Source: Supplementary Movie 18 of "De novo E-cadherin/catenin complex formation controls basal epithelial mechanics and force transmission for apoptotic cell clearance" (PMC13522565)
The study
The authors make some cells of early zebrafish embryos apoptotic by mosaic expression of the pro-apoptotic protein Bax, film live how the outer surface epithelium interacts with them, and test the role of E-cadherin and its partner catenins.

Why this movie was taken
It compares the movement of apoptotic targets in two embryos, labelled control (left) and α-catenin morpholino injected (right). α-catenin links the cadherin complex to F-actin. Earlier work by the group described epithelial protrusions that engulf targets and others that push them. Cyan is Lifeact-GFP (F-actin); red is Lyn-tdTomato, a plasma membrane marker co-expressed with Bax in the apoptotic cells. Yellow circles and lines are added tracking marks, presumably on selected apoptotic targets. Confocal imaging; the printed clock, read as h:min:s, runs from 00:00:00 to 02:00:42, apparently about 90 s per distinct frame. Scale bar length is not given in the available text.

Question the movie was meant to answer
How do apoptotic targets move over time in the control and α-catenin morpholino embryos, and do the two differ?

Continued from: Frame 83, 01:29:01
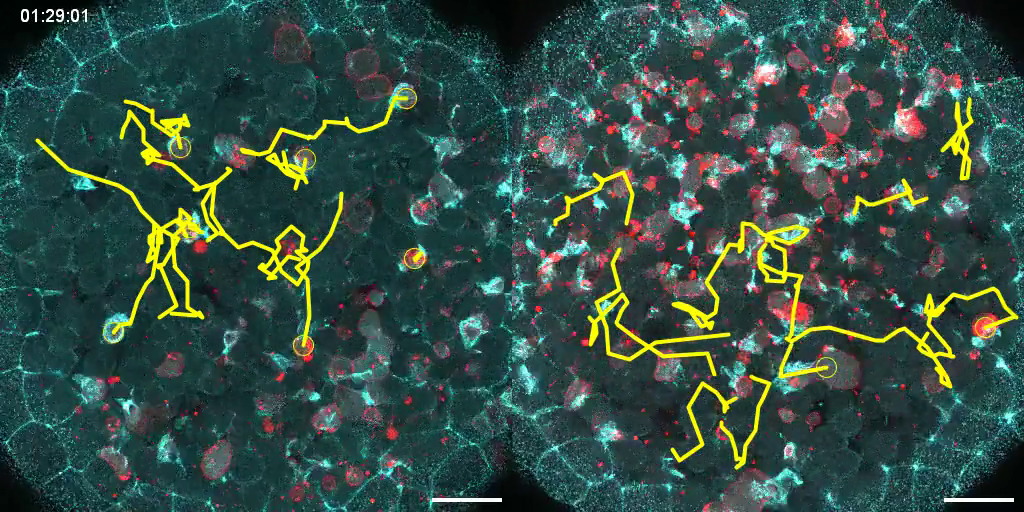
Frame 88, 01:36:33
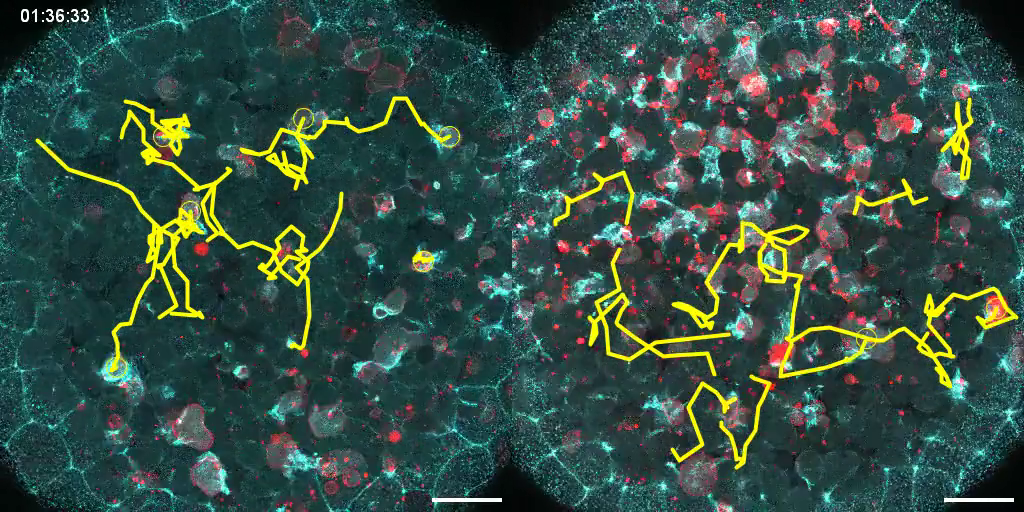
Pushing continues in both embryos, and the clearest arm-like event belongs to the morphant. An untracked, membrane-bright body there stays nearly in place for several minutes as dense actin changes around it, begins to creep, then in the last 90 s moves about three-quarters of a deep-cell diameter, leaving a long actin streak behind it. α-Catenin depletion therefore still permits actin-associated propulsion. The morphant's central target, a large pale dying cell, creeps, stalls, then moves again, changing shape as it goes. The marginal target moves less than one diameter.

In the control, the upper-central target backtracks, then runs over one diameter outward in 3 min with actin behind it. The upper-right one also travels over one diameter, in bursts, and the lower-left one moves about one within persistent actin. Conversely, the right-central runner stalls, acquires a compact actin coat and loses its track while a neighbouring fragment remains, suggesting selective engulfment, though it may have left the plane.

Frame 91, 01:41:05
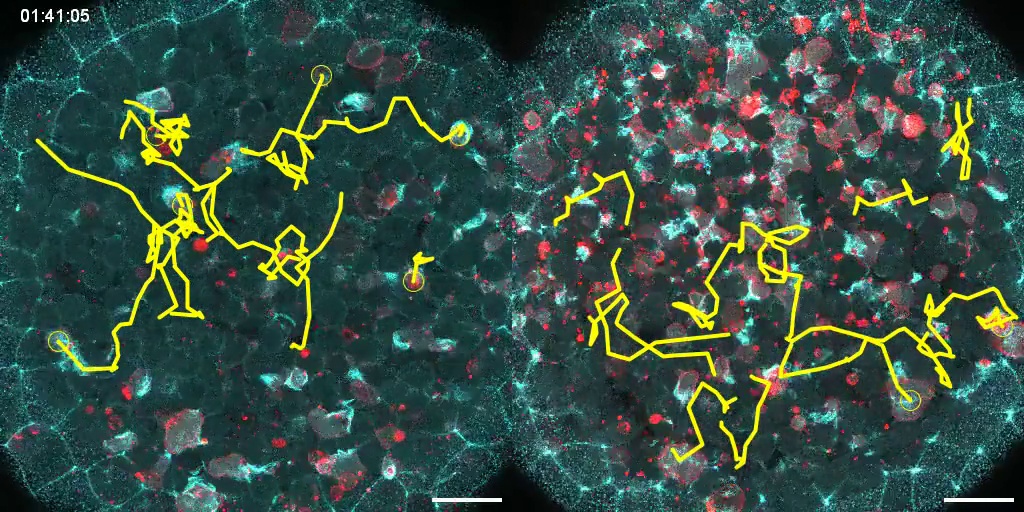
Directed pushing continues in both embryos, with one long run in each. The control's lower-left target leaves its persistent actin patch slowly, then accelerates and travels about two deep-cell diameters toward the margin, with dense actin trailing it. That actin now looks more like a propulsive protrusion than a closing cup. The control's upper-central target covers about one and a half diameters outward in 3 min, then stops. The other control targets move little: the upper-right one stalls in a compact actin coat, perhaps being engulfed, while actin brightens beside the nearly stationary left-central one.

The morphant's central target, the large pale cell, escapes its creep-and-stall pattern, travelling over two diameters toward the lower margin, fastest around 01:39, with actin present where the run began. Even a corpse about as big as a living deep cell can therefore be carried far, unless its own contraction helps. The marginal target shifts less than one diameter. α-Catenin depletion thus still permits long, abrupt displacement, while the morphant's crowded targets and rapidly changing actin patches show that clearance remains incomplete.

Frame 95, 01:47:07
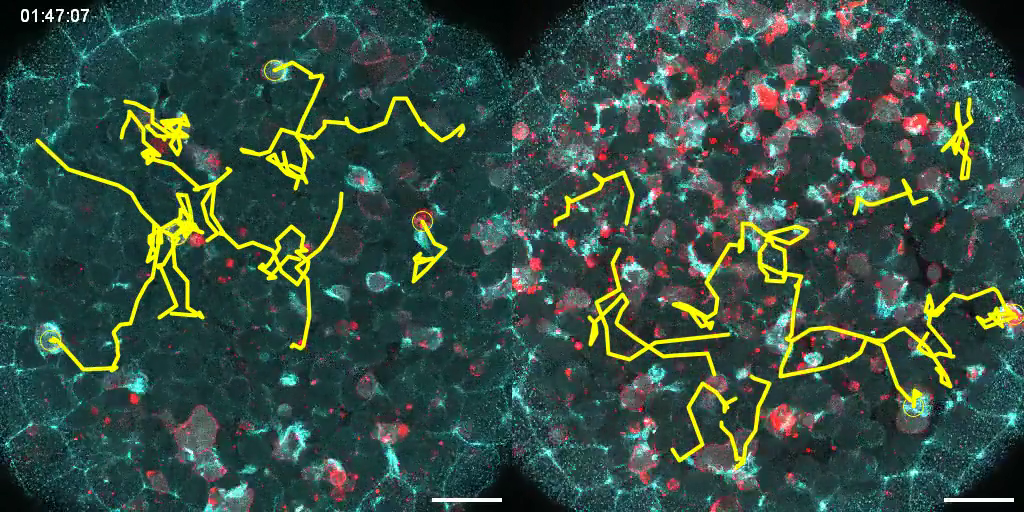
Pushing now favours the control, where two tracked corpses travel while both remaining morphant targets stay confined. The control's right-central target, which had shifted little before, covers just over two deep-cell diameters of path. It moves inward of its earlier route only after an outward leg, turning at around 01:44; its last step leaves an actin streak behind it, as expected of a second protrusion pushing from another side. The upper-central target stalls for 3 min, then runs more than one diameter.

Elsewhere in the control, actin encircles the nearly stationary lower-left target like a cup. The upper-right target's track ends and its compact actin then fades, and a small untracked actin ring beside it closes to a bright spot and dims between 01:42 and 01:47. Both are consistent with engulfment, though the bodies may have left the plane.

In the morphant, the central target jitters beside dense actin, and the marginal one moves only slightly at the field edge. An untracked bright body also stays put while actin changes sides around it. Assembly without net travel could reflect poor force coupling, but crowding, opposing pushes or only two tracks could explain it equally.

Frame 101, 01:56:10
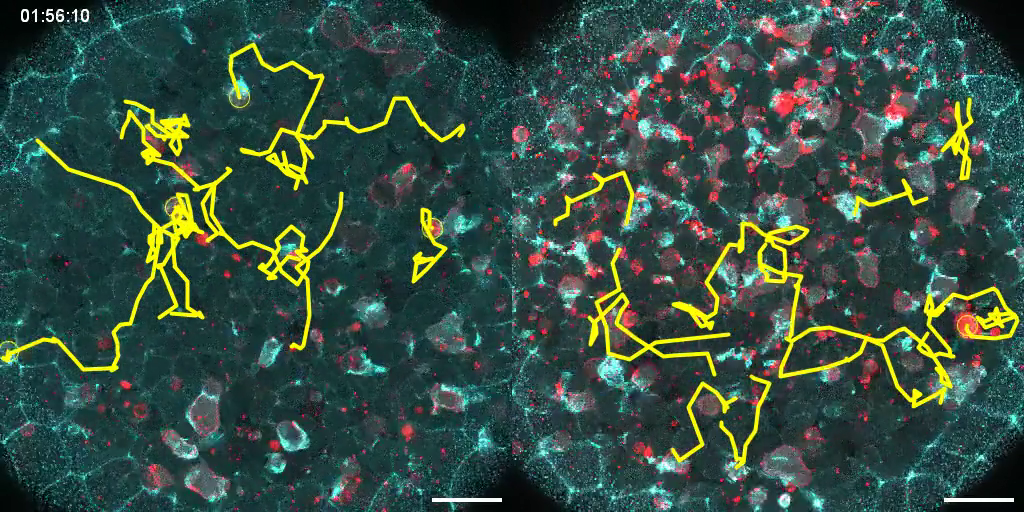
Pushing resumes in the morphant, weakening last interval's suggestion that its actin assembles without moving targets. Its marginal target slips along the edge of the field, gathers dense actin on its marginal side by 01:51:39, then moves inward most quickly over the next 90 s, leaving an actin streak behind it. Its net travel is just over one deep-cell diameter, so force still reaches some corpses after α-catenin depletion. The morphant's central target shifts over half a diameter before its track ends, but the large actin-laden cell remains in place, so it has not been cleared.

The control's lower-left target overturns my cup-like reading: it leaves its actin in one 90 s jump of about a diameter toward the margin, then stays at the field edge. The upper-central target covers nearly three diameters of path, outward and then inward, with actin switching to its new rear at the turn, as expected of successive pushes. An untracked control body follows the other course: a complete actin ring surrounds it from about 01:48, fills in to a compact mass by 01:52 and fades, as expected of uptake. The right-central target makes only a small loop, and a newly tracked one barely moves, so stalling also occurs with α-catenin present.

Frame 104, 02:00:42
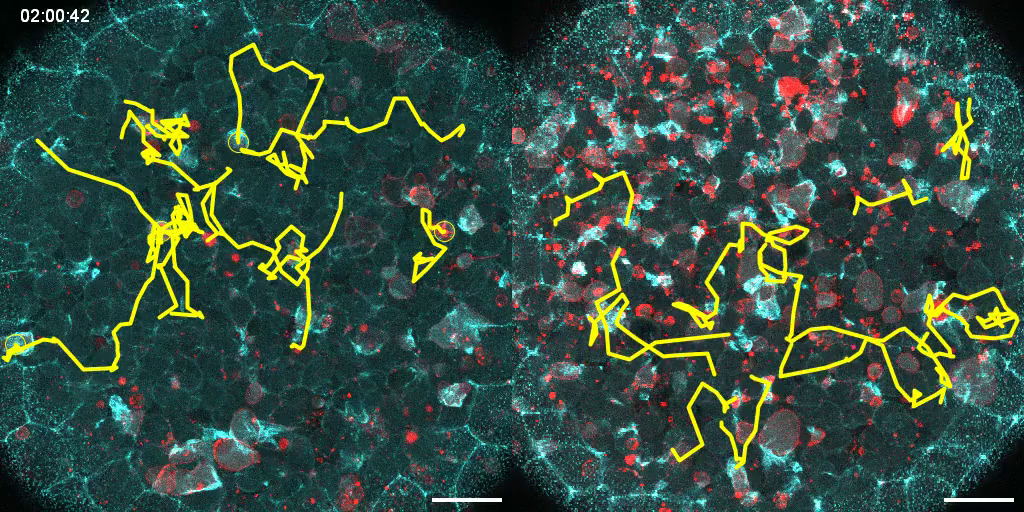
Pushing still moves one corpse in each embryo, and otherwise movement is short. The control's upper-central target continues inward by just over one deep-cell diameter, fastest between 01:57:41 and 01:59:11 after dense actin gathers behind it, then stalls. The morphant's marginal target travels about one diameter inward, again with actin on its trailing side before its fastest step. It ends elongated beside actin as its tracking circle disappears, so uptake, fragmentation or loss from the plane remain open.

The control's lower-left target barely moves while actin surrounds it; similar coats preceded departure before, so engulfment cannot be assumed. Large untracked control cells cluster near the margin beside spread actin, probably pushed together or contracting.

Over two hours, α-catenin depletion has not abolished actin-associated transport, and targets in both embryos alternate runs, reversals and stalls. The tracked morphant targets are not slower: a typical 90 s step is about a quarter of a cell diameter in the control and about a third in the morphant. What separates the embryos is the corpse load. Marked membrane rises from about 2% to 14% of the morphant's deep-cell field, while the control holds near 2% after the first minutes. This fits poorer clearance, but continuing or heavier death would add to it.

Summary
The surface epithelium of the early zebrafish embryo clears dying deep cells with actin-driven protrusions, known from earlier work to push or engulf targets. Here, corpses in both embryos move in the first 90 s and keep moving for two hours, alternating runs, stalls and reversals. Dense F-actin often trails a moving corpse and sometimes stretches into a streak, as in the control's run to the margin (00:45–00:54) and a morphant body's jump near 01:36. This fits epithelial arms pushing in turn from different sides, although contraction of the dying cell could contribute and the protrusions' owners cannot be traced. Actin rings that close and fade suggest uptake in the control near 00:44, 01:44 and 01:50, and in the morphant at 00:45–00:51, but complete internalisation is never resolved. Meanwhile corpses fragment. Marked membrane climbs from about 2% to 14% of the morphant's deep-cell field, whereas the control stays near 2% after the first minutes.

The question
The movie answers this largely: targets in both embryos follow irregular paths of several deep-cell diameters, and the morphant's are not slower. Over about ten drawn tracks in each, the median step per 90 s is about a quarter of a cell diameter in the control and about a third in the morphant, and the longest tenth of steps exceed roughly two-thirds of a diameter in both. Paths are similarly tortuous, and each embryo has single episodes that outrun the other. So α-catenin depletion did not abolish, or visibly slow, transport here. A modest change could be hidden: there is one embryo per condition, tracks are few and selected, depth is limited, knockdown efficiency is not shown, and corpse load differs.

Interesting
1. Actin coats do not reliably predict engulfment. The control's lower-left corpse sat in dense actin, then departed twice (after 01:36 and 01:47). Cups may fail or convert into pushing protrusions; in macrophages lacking Myo1e/f, actin rings form early and the cup recedes before trying again [PMC13142426], though that is a different cell and target. I am fairly confident of the sequence, not of the mechanism. Mosaic epithelial Lifeact, a phagosome marker and fast volumetric imaging would test it.

2. Debris accumulates in the morphant while transport continues. α-Catenin might matter more for uptake than for movement. The paper's companion movie of what appear to be the same two embryos, which adds a plane through the epithelium, points the same way: near 01:20 the control's epithelium already holds several marked bodies and the morphant's almost none, and at two hours the control's inclusions look larger and more numerous. Confidence is moderate, because death may be greater or later in the morphant and this comparison was by eye. Matched Bax doses, whole-volume corpse counts, acidification reporters and α-catenin rescue would separate these.

3. Pushing gathers corpses as well as dispersing them. Two control targets came together around 01:09, moved jointly by 01:15 and separated by 01:21. Neighbouring epithelial cells may push without coordination, so dispersal would emerge statistically. Confidence is moderate for the movement, low for the cause. Tracking all targets with labelled individual epithelial cells, against random-walk simulations, would test it.

